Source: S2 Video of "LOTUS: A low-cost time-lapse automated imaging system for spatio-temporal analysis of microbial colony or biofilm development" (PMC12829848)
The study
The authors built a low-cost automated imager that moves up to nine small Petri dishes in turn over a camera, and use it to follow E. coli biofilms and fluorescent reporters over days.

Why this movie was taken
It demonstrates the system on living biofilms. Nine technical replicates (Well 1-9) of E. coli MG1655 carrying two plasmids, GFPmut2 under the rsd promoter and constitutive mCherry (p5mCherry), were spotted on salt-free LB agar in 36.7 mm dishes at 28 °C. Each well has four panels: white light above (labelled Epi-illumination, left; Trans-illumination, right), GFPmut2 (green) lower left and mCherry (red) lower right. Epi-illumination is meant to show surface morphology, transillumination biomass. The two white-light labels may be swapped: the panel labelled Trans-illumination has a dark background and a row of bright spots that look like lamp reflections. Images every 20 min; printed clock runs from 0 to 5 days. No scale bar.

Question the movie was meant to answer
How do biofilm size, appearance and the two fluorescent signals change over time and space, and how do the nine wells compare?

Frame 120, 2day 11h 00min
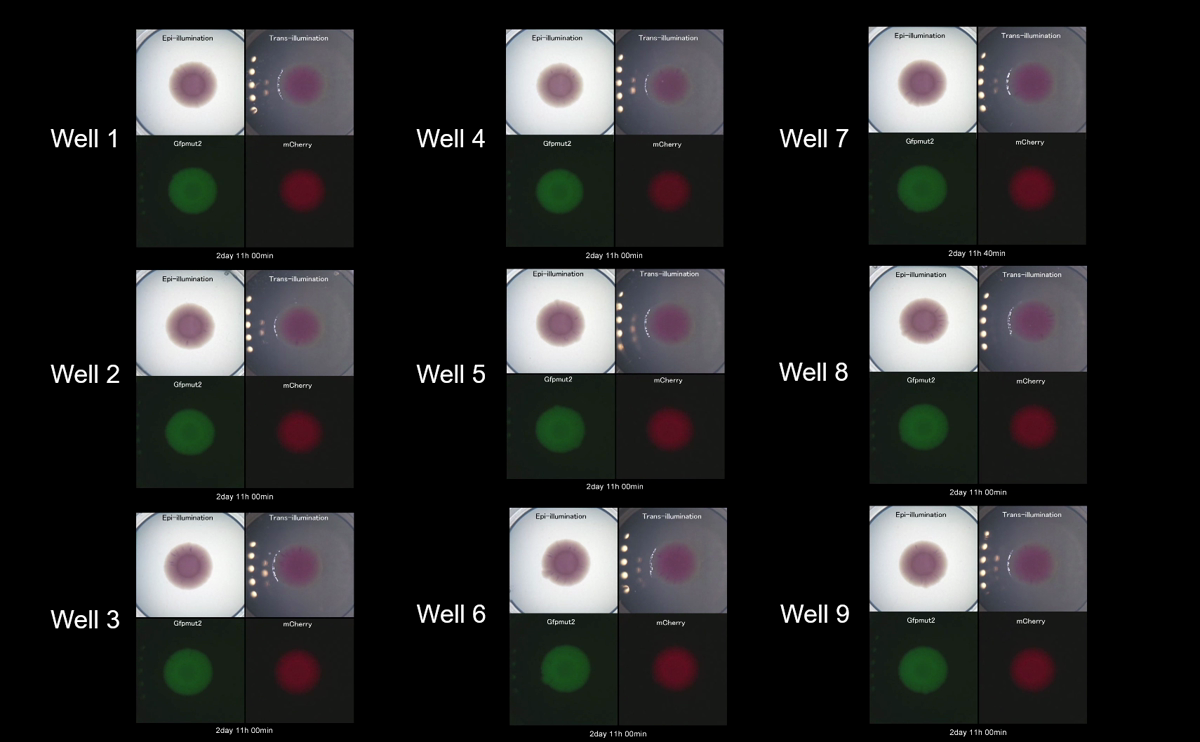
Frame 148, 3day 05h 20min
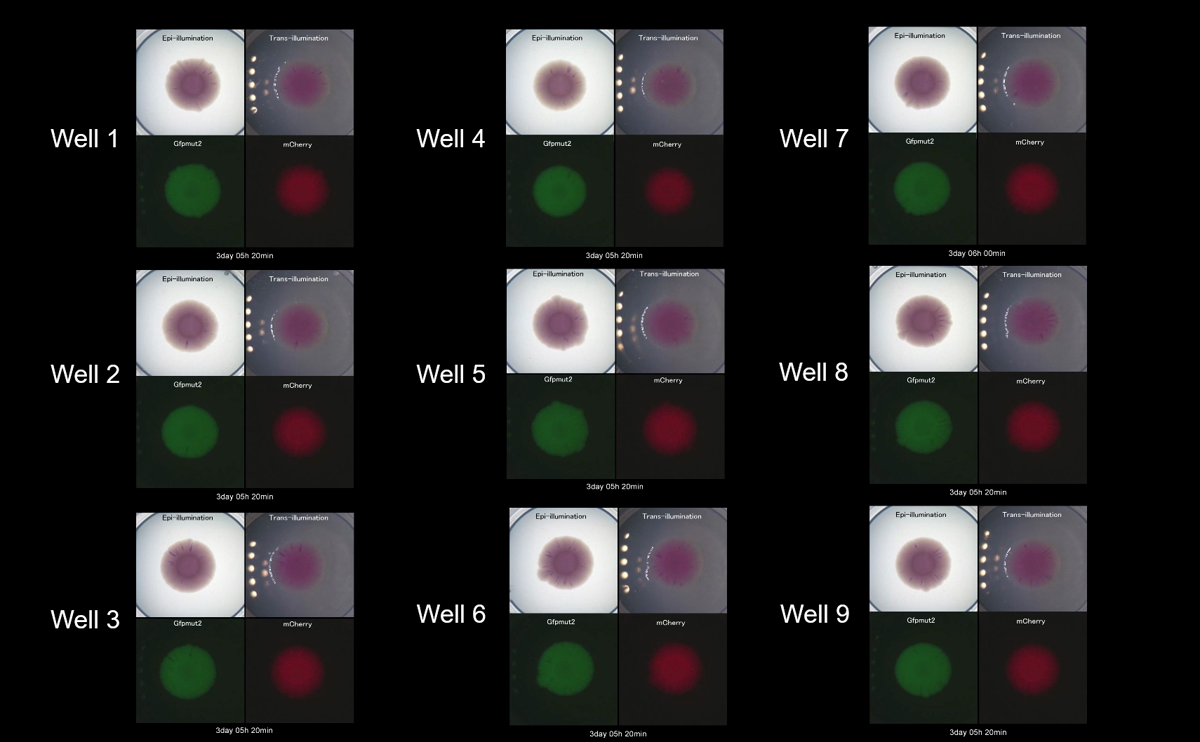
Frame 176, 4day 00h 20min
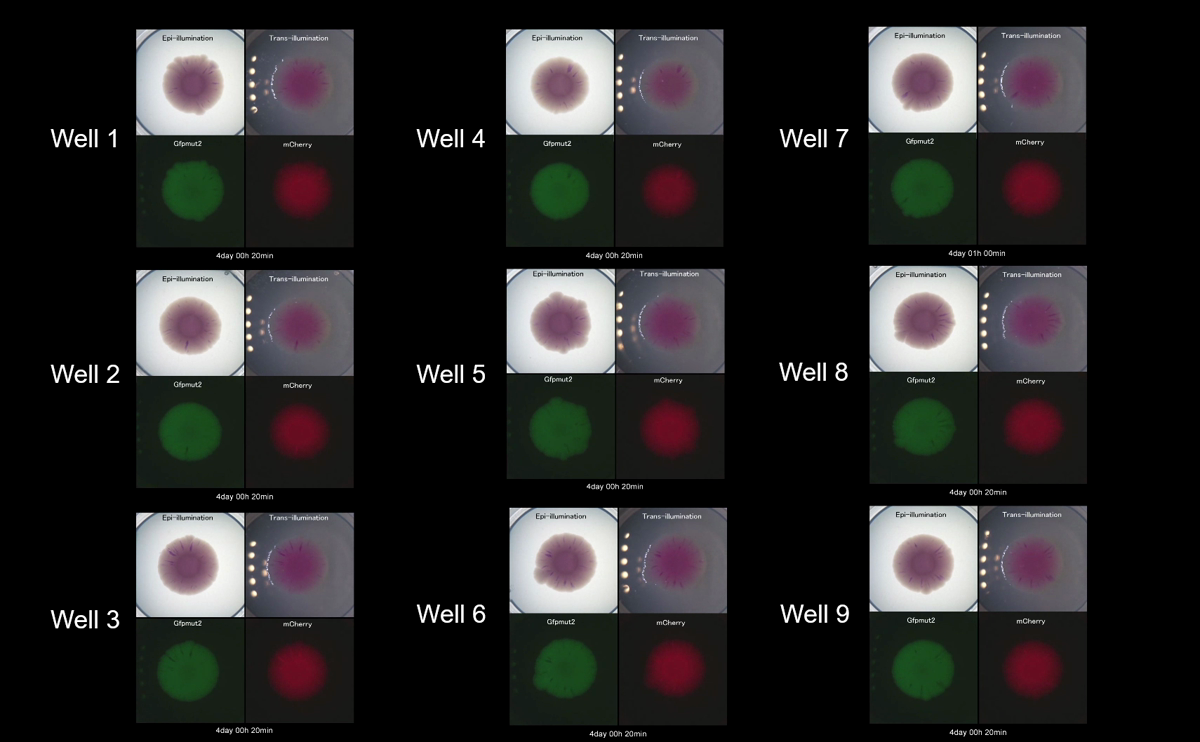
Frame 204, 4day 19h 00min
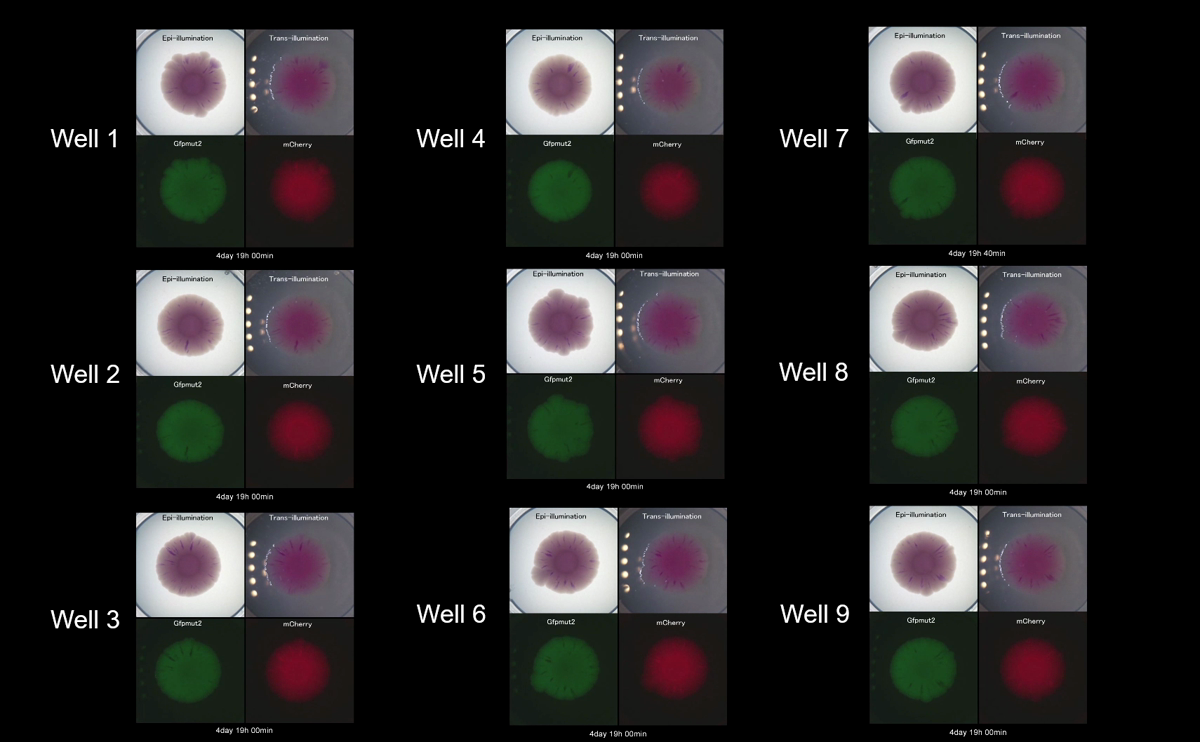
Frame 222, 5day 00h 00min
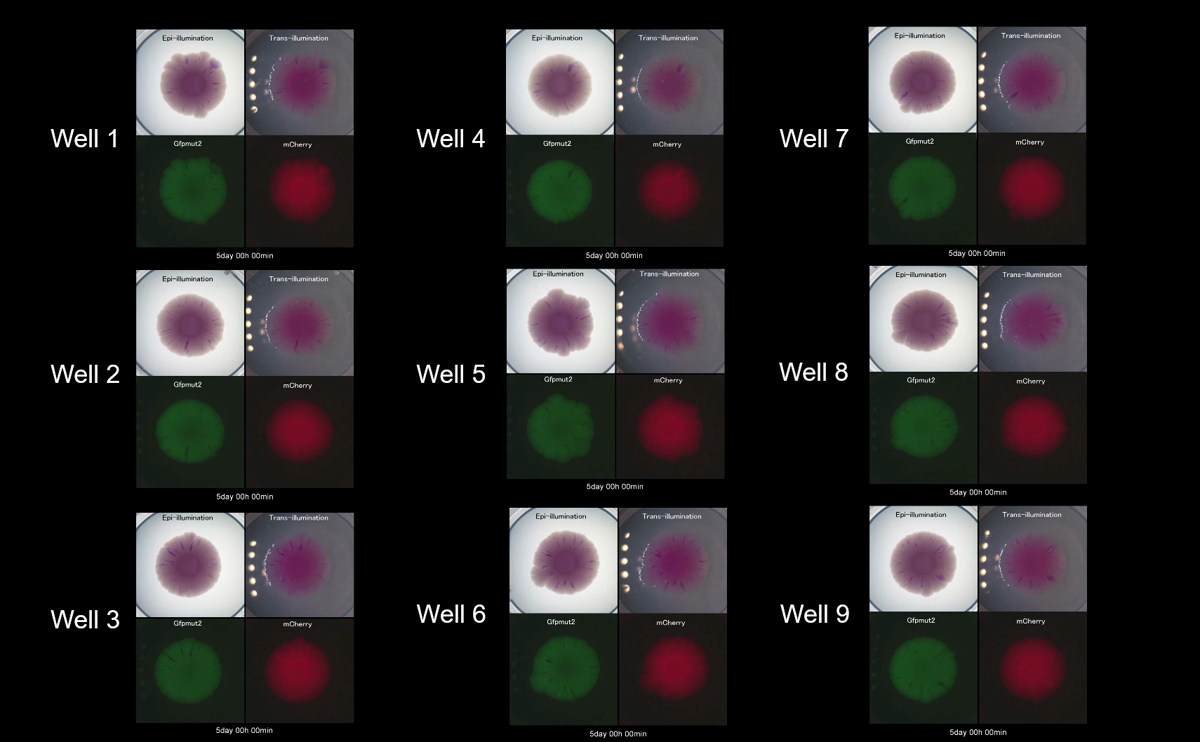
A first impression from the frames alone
One-sided reporter sectoring: radial streaks are always low in GFPmut2 and purple, and no reciprocal pale, GFP-bright streaks are seen. Seen: from about day 2, narrow radial streaks appear, lengthen outward from fixed inner ends, and become dark in white light, low in GFPmut2 and slightly high in mCherry. I see no clear reciprocal class (low mCherry, high GFPmut2). Established: spatial drift at a growing front sorts neutral plasmid states into sectors, and two coexisting plasmids can compete or segregate. Inference: neutral sorting should give both classes, so a single class suggests directional loss or copy-number decline of the rsd-GFPmut2 plasmid with a compensating rise of p5mCherry. It could instead be a heritable cell state or a fold. Because streaks start about as bright in GFPmut2 as their neighbours, stable GFP may be diluting after the genetic change.

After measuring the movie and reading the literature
Purple mCherry-rich streaks look dark in green
All nine E. coli biofilms in this movie develop narrow radial streaks that are rich in red pigment and dark in green; what causes them is untested, and part of the green darkness may only be the red pigment absorbing light.

Tests that would settle the cause were not possible: replating, plasmid qPCR, single-cell fluorescence and an absorption calibration. What follows separates what is seen from what is inferred.

Seen: from about day 2, all nine biofilms show narrow radial streaks, purple in white light and dark in GFP. Comparing each pixel with neighbours at the same radius gave 92 GFP-low patches, 8-13 per well; 91 of 92 had raised mCherry and 91 of 92 darker white light, while blue light changed little. That is pigment rather than a fold. Strong patches are one-sided (58 low, 2 high at 12%), but the imbalance weakens at 5% (106 to 44; Well 8 alone 13 to 13), and for mCherry at 3% it is 113 to 90. So 'no reciprocal streaks' holds for strong streaks only.

The first reader suggested loss of the GFP plasmid with compensating mCherry. Fig 5 shows purple streaks, though faint, in a strain with p5mCherry and a promoterless GFP plasmid, and none in the two strains without p5mCherry; each is one still. In S3, with rsd-GFP only, none of nine biofilms had streaks. Streaks therefore go with the mCherry plasmid in these few images.

GFP dimming follows the purple darkening from 27 to 60 h, and across 92 patches it scales with pigment absorbance (r = -0.79). mCherry absorbs green light, so some GFP is probably hidden. A simple model explains about 7% of a 17% median drop; worst-case geometry would cover 79 of 92. Against a purely optical account, GFP is already about 2% low at 3 h, before pigment and before mCherry rises. This also means the movie does not show mCherry changing first, and leaves GFP-plasmid decline possible. One Well 5 wedge, GFP-low with little pigment, is its best candidate.

Nor does the movie show that streaks are costly. Purple ends a median 4.8 px short of the front, but rim tissue may just be too young to colour. Front lag is under 0.3 px and no greater in the 23 strongest, and two purple wedges bulge outward.

My preferred reading, at 45%, is mCherry-high sectors with partly masked GFP; GFP-plasmid decline stands at 25%. The paper prints the streaks in Fig 5, but the passages I read do not mention them and report 'no obvious changes between wells'. S16, S17 and S21 panels and S2 File were not viewed. The nearest paper opened, PMC6170782, describes engineered two-plasmid sorting. The practical point is that red pigment can alter the green reading in two-colour biofilms.

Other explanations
(a) Directional loss or decline of the rsd-GFP plasmid, first reader's idea: about 25%. For: early GFP deficit before pigment; GFP below the uniform absorption model in 92 of 92; the one Well 5 wedge. Against: fainter purple streaks without rsd-GFP in one still; no GFP-low streak in 6 of 6 S3 GFP panels, so the GFP plasmid alone gave none there. Loss of the pUA66 backbone itself is not excluded.
(b) Absorption alone, GFP unchanged: about 10%. Against: early GFP deficit without pigment, 13 of 92 below worst case. For: the tight tracking with pigment.
(c) Non-genetic high-mCherry cell state, or local physiology along radial tracks: about 15%; not separable here.
(d) Folds or thickness: under 5%; blue transmission changes only -0.027 while mCherry rises and GFP falls.
(e) Drift, light, compression or display: under 2%; four image modes and nine wells agree.
(f) Neutral two-sided sorting: not favoured by strong patches (58:2 GFP), but weaker thresholds give 106:44 GFP and 113:90 mCherry, so faint reciprocal sectors cannot be ruled out at this resolution; one pale, red-dark mark in the U66+p5mCherry still may be one.

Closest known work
Nearest opened: PMC6170782 (passages): E. coli colonies with two plasmids (sfGFP, mCherry2) that are made incompatible sort into domains. Same: two-colour plasmid lineages in a colony. Differs: engineered, reciprocal, chosen segregation. What is left as new: one-sided strong streaks, appearing on days 2-5 in an ordinary dual-reporter biofilm, with mechanism unknown.
PMC9262894 (passages): cotransformed fluorescent plasmids give mosaic colonies of varied intensity in patterns described as not sector-like. Differs: same selection, no late streaks.
Not opened, abstracts only: PMC8443724 (sectors in expanding E. faecalis), PMC7092555 (deleterious mutations at E. coli fronts), PMC3061898 (expression and ColE1-like plasmid loss), PMC9720003 (multicopy plasmid instability theory).
Seven title/abstract searches found no report of this form; weak evidence of absence.

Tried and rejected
Bulges as a reciprocal class: of 16, 13 are slightly GFP-high at 24-28 px, but most are also mCherry-high and darker in blue (thicker); only 3 have mCherry below background there, by at most 0.014. Well 5 at 83 deg is mCherry -0.041 with GFP +0.011 at 20-24 px; too weak to count.
'mCherry rises first': withdrawn after rereading a check.
Costly clones losing the front: withdrawn as support; lag is sub-pixel and purple may stop short because rim tissue is young.
'Lengthen outward': a check fits pigment maturing along a track already laid down, but does not separate this from growth of the streak.
A check failed on a filter error and was rerun as 18. No tool calls remained after a check, so nothing further could be tested.

